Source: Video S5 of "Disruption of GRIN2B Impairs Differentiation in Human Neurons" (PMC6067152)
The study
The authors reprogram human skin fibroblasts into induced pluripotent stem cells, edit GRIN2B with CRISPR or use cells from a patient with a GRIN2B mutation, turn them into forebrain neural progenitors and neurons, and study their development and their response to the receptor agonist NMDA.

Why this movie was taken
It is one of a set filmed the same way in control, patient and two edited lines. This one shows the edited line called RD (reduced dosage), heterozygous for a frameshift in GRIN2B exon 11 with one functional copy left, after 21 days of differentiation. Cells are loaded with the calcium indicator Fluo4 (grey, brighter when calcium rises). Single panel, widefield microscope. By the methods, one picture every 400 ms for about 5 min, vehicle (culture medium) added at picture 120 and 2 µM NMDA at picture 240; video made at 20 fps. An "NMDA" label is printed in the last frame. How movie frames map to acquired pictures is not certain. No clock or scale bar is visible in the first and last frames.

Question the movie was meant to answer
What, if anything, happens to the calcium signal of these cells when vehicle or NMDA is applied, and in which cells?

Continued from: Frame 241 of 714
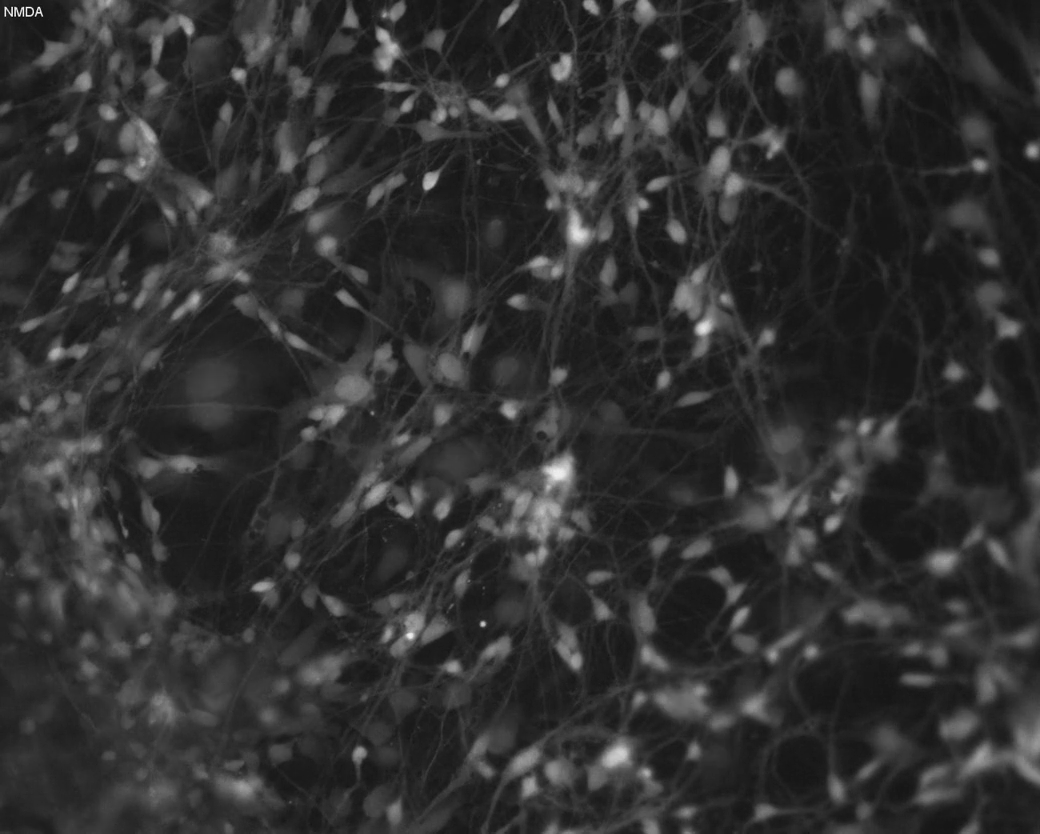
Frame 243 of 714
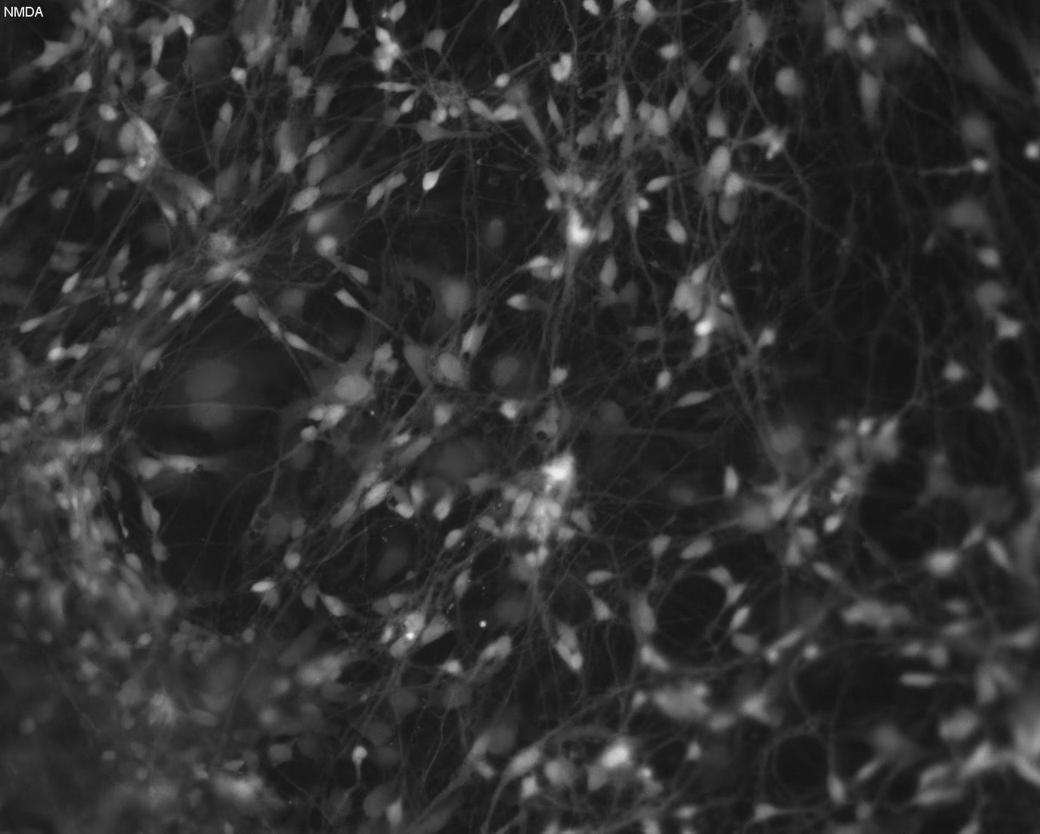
Calcium keeps climbing in the culture: over these roughly 0.8 s the typical soma goes from about 1.5 to nearly 1.6 times its resting Fluo4 signal, almost half of the somata gain a further 5% or more, and none clearly falls. The broad cells in the large gap creep up as well, while the one above the cluster bordering the sparse region is already almost level. The jump was therefore neither a single-picture flash nor a simple step.

A rise that slows but goes on suits agonist still mixing down to the cells, with calcium entering through NMDA receptors faster than pumps and exchangers remove it. NMDA receptors desensitise only partly while agonist remains, so entry can be sustained. The thin haze over empty areas hardly changes, so it does not account for the climb. No wave front passes between neighbours, as expected when the bath delivers the stimulus to all cells at once.

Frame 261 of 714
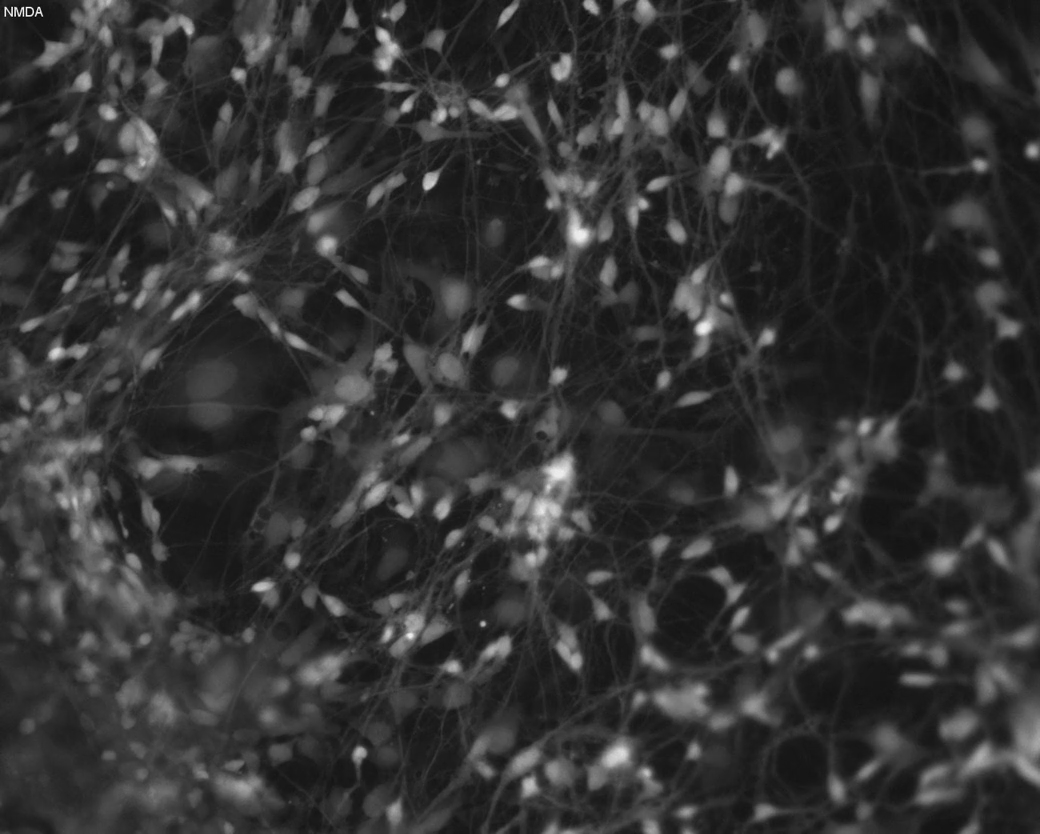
The cells climb toward their peak for a further 7 s, about 8 s after NMDA: the typical soma reaches about 1.8 times its resting Fluo4 signal, and more than nine in ten have gained at least another 5%. Compact, neuron-like somata gain most in this phase, some much more than their neighbours. The broad cells in the large gap rise only slightly, and the one above the cluster bordering the sparse region stays level at about two and a half times rest.

This difference in timing is hard to explain by focus or lighting and supports calcium signals of more than one kind. The broad cells may respond fast because stores empty or their flat shape fills quickly; the neurons may climb slowly as agonist mixes in, NMDA receptors depolarise them, and magnesium block is relieved enough to admit more calcium. Calcium rises in the thick clump beside the gap too, where overlapping somata become brighter together.

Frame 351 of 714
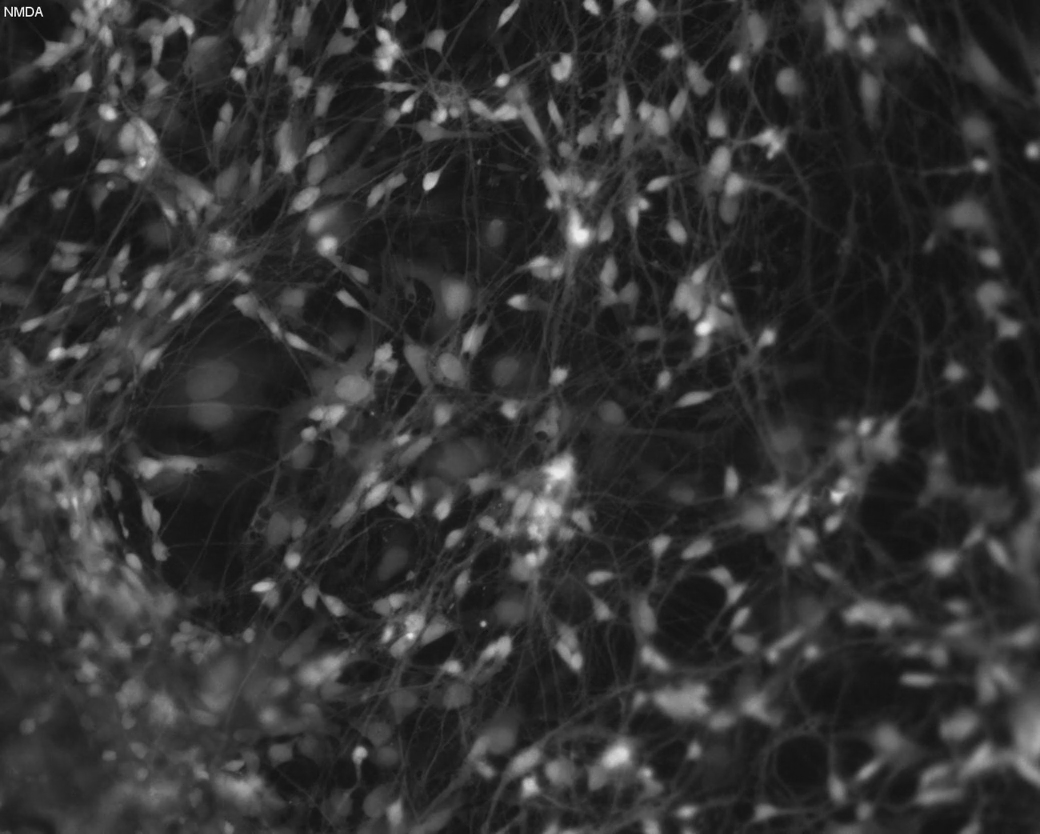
The culture reaches its calcium peak and holds it: the typical soma tops out at about 1.9 times rest some 25 s after NMDA and is still near 1.85 at about 44 s. Cells part ways, however. Over a third gain a little more across the interval, about one in eight has begun to fall, and the broad cell above the cluster bordering the sparse region is already declining while those in the large gap still creep up. Entry through NMDA receptors and voltage-gated channels is probably balanced by pumps and exchangers, with the balance set cell by cell.

In the cluster beside the sparse region, a small soma takes a second step roughly 20 to 26 s after the agonist, from about 1.3 to 2 times rest, then eases back slightly. It may have crossed a threshold that recruits voltage-gated channels.

The cells that pulsed on their own before NMDA, such as the spindle-shaped soma, now follow smooth, raised curves. Sustained depolarisation, or calcium already high enough to hide further pulses, could silence them.

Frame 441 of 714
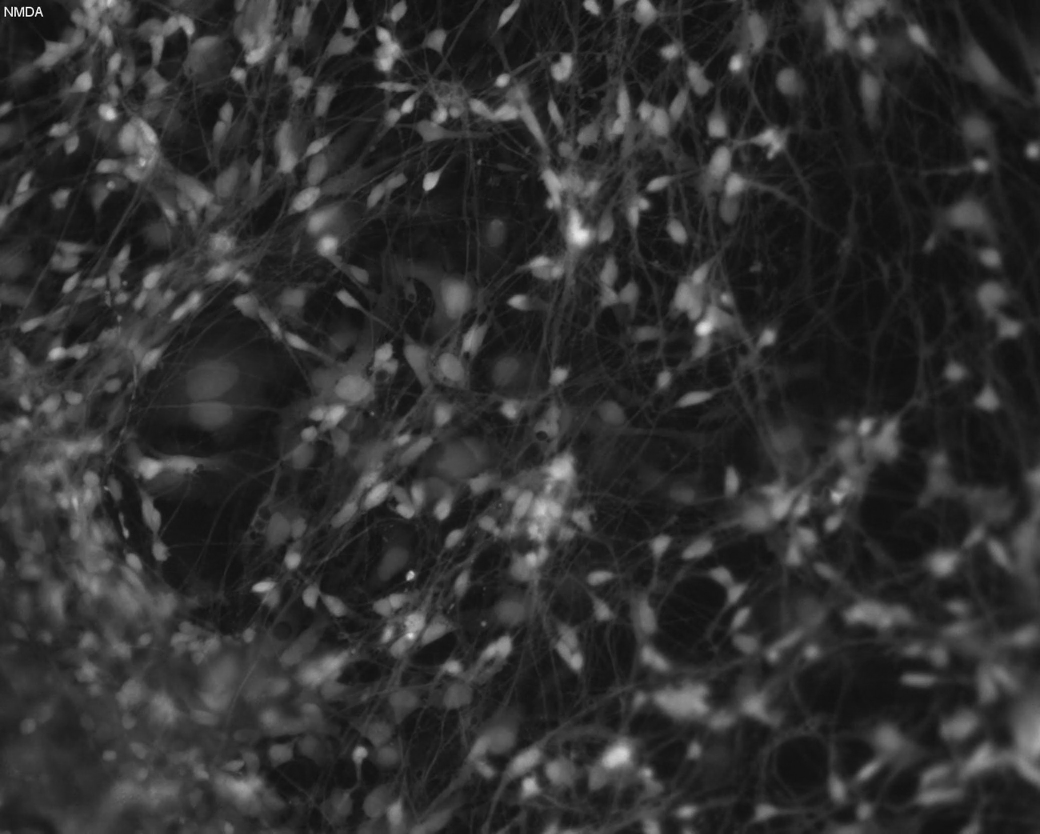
The calcium response begins to subside while NMDA is still present: by about 80 s after the agonist the typical soma is down to about 1.7 times rest, and more than half have lost over 5% in this interval. Resting signal did not fade over a comparable time before NMDA, so bleaching alone is unlikely. Extrusion, calcium-dependent desensitisation of NMDA receptors, which calcium entry itself promotes in cortical neurons [PMC6233507], or loss of dye could contribute. The broad cells in the large gap hold their raised level.

Two small-scale events stand apart. The soma that was brightest from the start, which hardly rose with NMDA, loses about a fifth of its signal in several seconds, perhaps as a failing cell leaks dye. A very small, compact body above a bright cell group between the large gap and the brightest clump had risen modestly with its neighbours, then brightens strongly from about 64 s to reach nearly five times its resting signal and stay there. Failing calcium control in a shrunken cell or fragment is likelier than a healthy neuron's response.

The soma beside the sparse region dims back, clearing calcium.

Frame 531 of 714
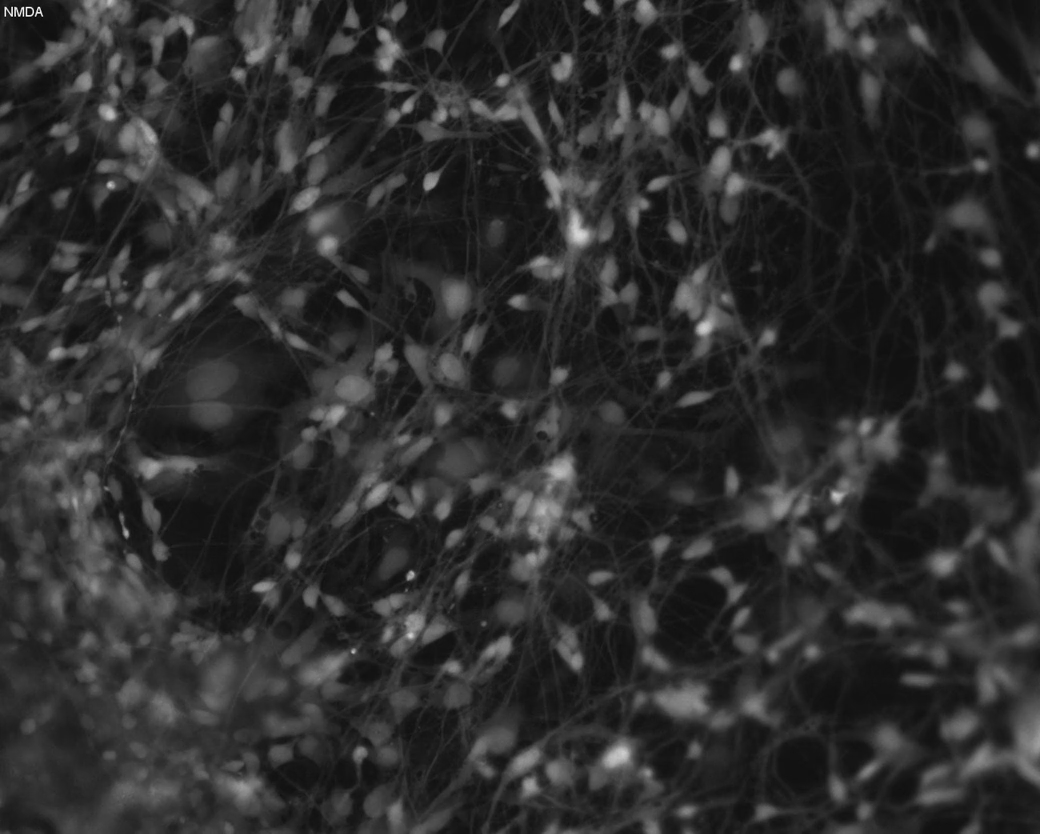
Calcium keeps subsiding across the culture: about 116 s after NMDA the typical soma is near 1.5 times rest, and most have lost another 5% or more, each at its own pace. The broad cells in the large gap still hold about two and a half times rest. Neurons therefore seem to restore balance between entry and extrusion sooner than these flat cells, which may clear calcium slowly or report it through slowly exchanging dye.

A few small structures go the other way. By about 92 s a point below the compact body lights up, and a round body in the cell cluster far above the large gap brightens over about 20 s. Both are smaller than most somata, so swellings, failing fragments or drifting debris are likelier than healthy neurons. The compact body stays bright for most of the interval, and a bead on a neurite bordering the gap brightens. Excess NMDA can bead dendrites in other neurons, but this bead was visible before the agonist.

The soma beside the sparse region brightens again, against the general decline, so its entry has briefly regained the upper hand.

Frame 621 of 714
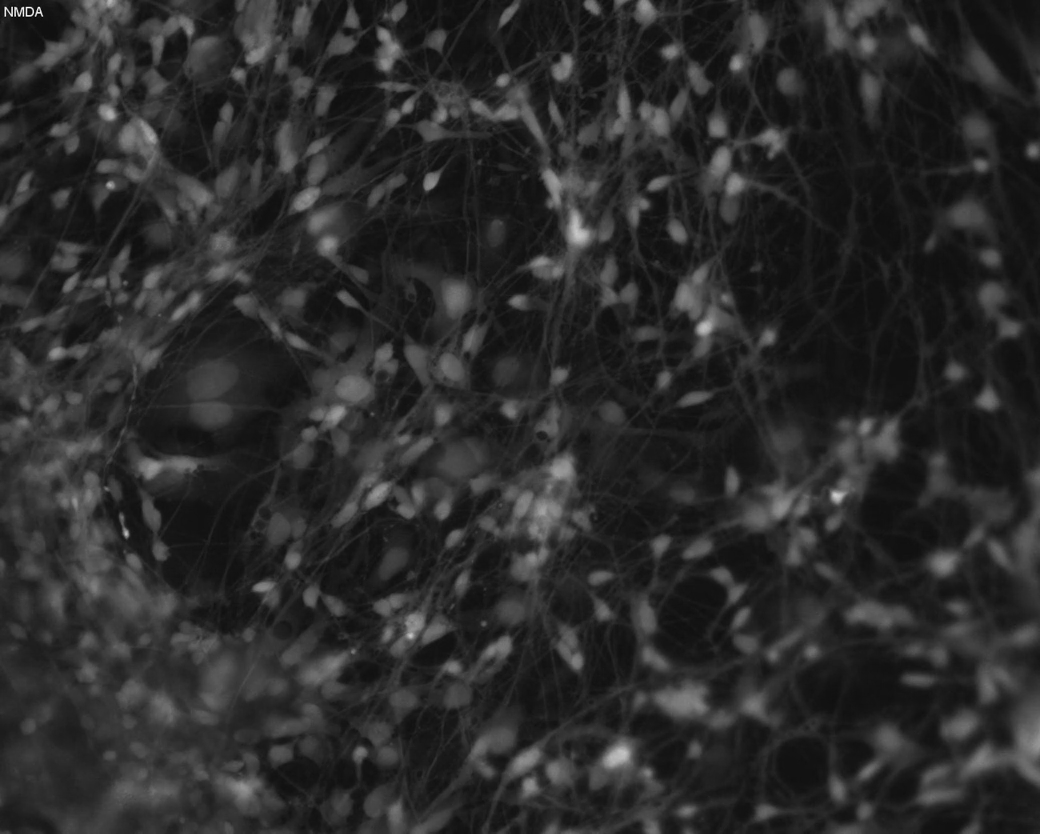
Most cells go on clearing calcium, with the typical soma near 1.35 times rest about 152 s after NMDA, while the broad cells in the large gap remain far above their resting level. Since the agonist has not been washed out, the fall probably reflects desensitising receptors and working extrusion rather than loss of stimulus.

The compact body that lit up earlier dims steadily over this interval, to about half its brightness by 132 s and close to nothing by about 150 s, as does the point below it. Calcium clearance could do this, but so could leakage of Fluo4 through a ruptured membrane or detachment. A small focal shift is a weaker explanation, because nearby somata keep their outlines and the bead on the neurite bordering the gap continues to brighten.

The soma beside the sparse region climbs slightly further and stays bright, while most of its neighbours decline, so calcium there remains high. No delayed wave or renewed network response appears.

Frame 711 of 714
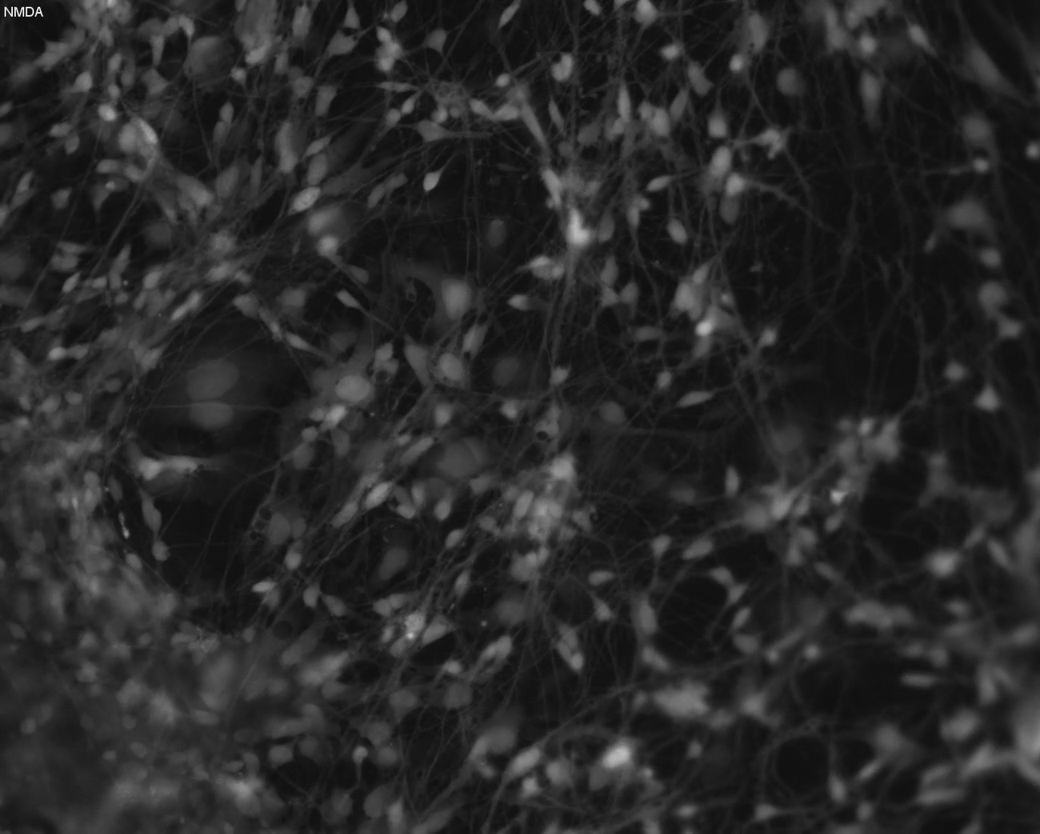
Most cells move closer to rest but have not reached it: about 188 s after NMDA the typical soma is still about 25% above its level before the agonist, and only a minority are back within 10%. The broad cells in the large gap begin a slow decline yet remain more than twice as bright as before. Calcium removal thus slightly outpaces entry in nearly every cell, with no late wave or recruitment.

The small structures now follow. The round body in the cluster far above the gap fades over most of the interval, the bead on the bordering neurite dims after its late peak, and the soma beside the sparse region falls while keeping its shape. Calcium clearance explains the shared direction, though dye leakage may contribute.

In this RD culture, then, vehicle evokes no shared response, whereas 2 µM NMDA is followed by a fast, nearly culture-wide and slowly reversing calcium rise. One functional GRIN2B copy leaves enough signalling for that. Whether the rise is smaller than normal can be judged only against the matched control.

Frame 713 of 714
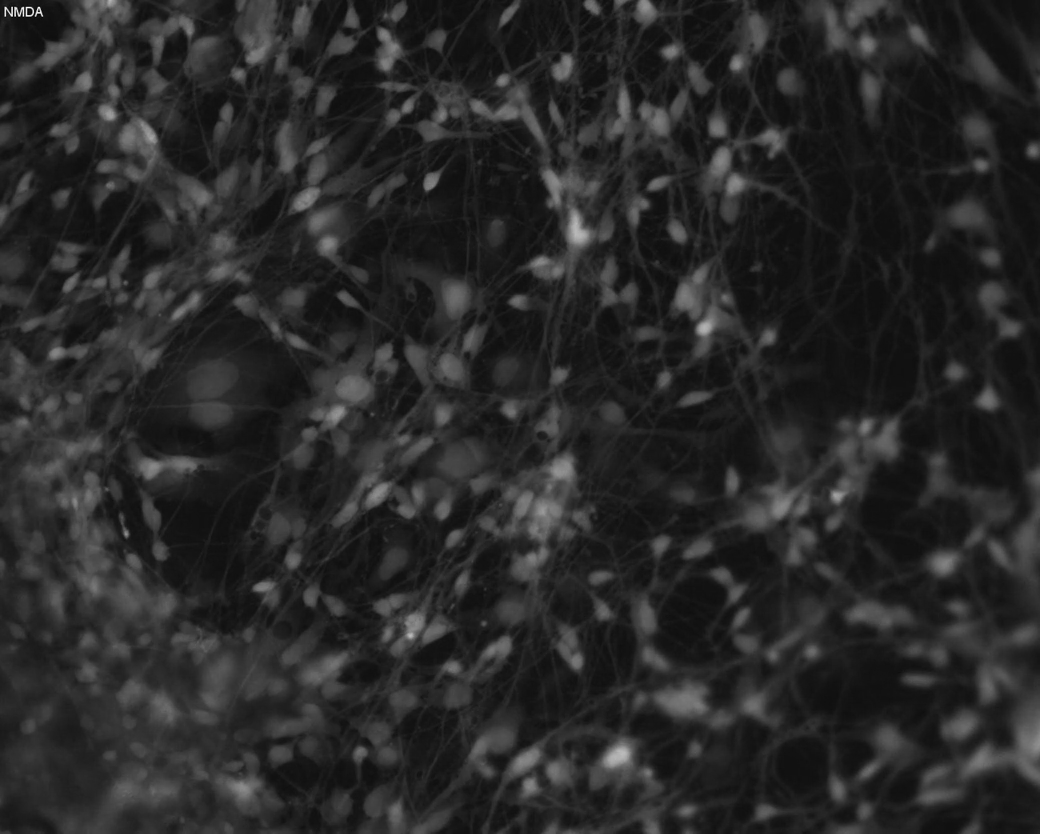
The culture does not visibly change over the last 0.8 s, about 189 s into NMDA: somata, neurites and the broad cells in the large gap keep the same Fluo4 signal, and the bead on the bordering neurite neither fades nor recovers beyond flicker. The recording therefore ends with most cells still modestly above rest and no new calcium rise.

The movie shows that these RD cells and their Fluo4 can report a large change, but not which receptor produced it. An NMDA receptor blocker would be needed to separate receptor entry from effects of adding fluid, and a calcium ionophore or potassium depolarisation would show how near the dye came to its ceiling.

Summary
Human forebrain neurons, probably mixed with progenitors, keep cytosolic calcium low with pumps and exchangers. NMDA can raise it by opening receptors, including GluN2B-containing ones, and by depolarising cells enough to recruit voltage-gated channels. RD cells, with one functional GRIN2B copy, probably have fewer such receptors.

At one picture per frame (400 ms), most cells stay near rest for 48 s of baseline and 47 s of vehicle, but a minority, about one soma in ten, make slow, unsynchronised transients of 12% or more, typically lasting about 10 s. Vehicle adds only a passing haze. At NMDA (about 96 s) the typical soma gains about 50% within 0.8 s, climbs to about 1.9 times rest by 25 s, and then declines to about 1.25 times rest at 285 s. Nearly all cells take part. Spontaneous transients almost disappear. A few small bodies and one soma brighten later and fade on their own.

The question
Largely answered for this well. Vehicle evokes no shared somatic response (frames 121–239). NMDA addition is followed by a calcium rise in nearly every cell (frame 241 onward): more than 80% of somata exceed 1.5 times rest by frame 301. It is fastest and proportionally largest in broad, flat cells, while compact, neuron-like somata climb over about 10 to 25 s. A cell-free bright speck that stays constant, the different sizes and time courses of the responses, and the slow decline argue against an optical step, although a thin haze and perhaps a pause in recording add to the abrupt start. No blocker shows that NMDA receptors carry the rise.

In the matched recordings measured in the same way, the typical peak within about a minute is about 2.8 times the level before NMDA in control, 1.9 in RD, 1.5 in patient and 1.2 in LOF cells, where the rise is late. That order fits reduced dosage leaving a partial response, but each is one well with its own dye loading and baseline.

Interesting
First, some somata make repeated slow calcium transients before NMDA and almost none after. Store release or slow voltage-gated entry could drive them, as in other human stem-cell-derived neurons [PMC5671755], and sustained depolarisation or high calcium could silence or mask them. Confidence in the transients is high, in the cause low. Test with store depletion, tetrodotoxin and calcium-channel blockers, and wash NMDA out to see whether they return.

Second, the broad cells in the large gap rise at once and stay more than twice as bright to the end, while most neurons decline; another broad cell peaks early and falls. They lie under crossing neurites, and the bright ovals may be nuclei of flat progenitors or glia-like cells. Confidence in the different time course is moderate. Add an NMDA or ATP-receptor blocker, then stain for SOX2, GFAP and MAP2.

Third, a compact body brightens to about five times rest from 64 s after NMDA and fades away by about 150 s, while a soma beside the sparse region rises in a second step at 20–26 s. Both may show failing or threshold-dependent calcium control. Confidence in the changes is high, in the causes low. Combine Fluo4 with a viability dye, and repeat with vehicle alone for the same time.

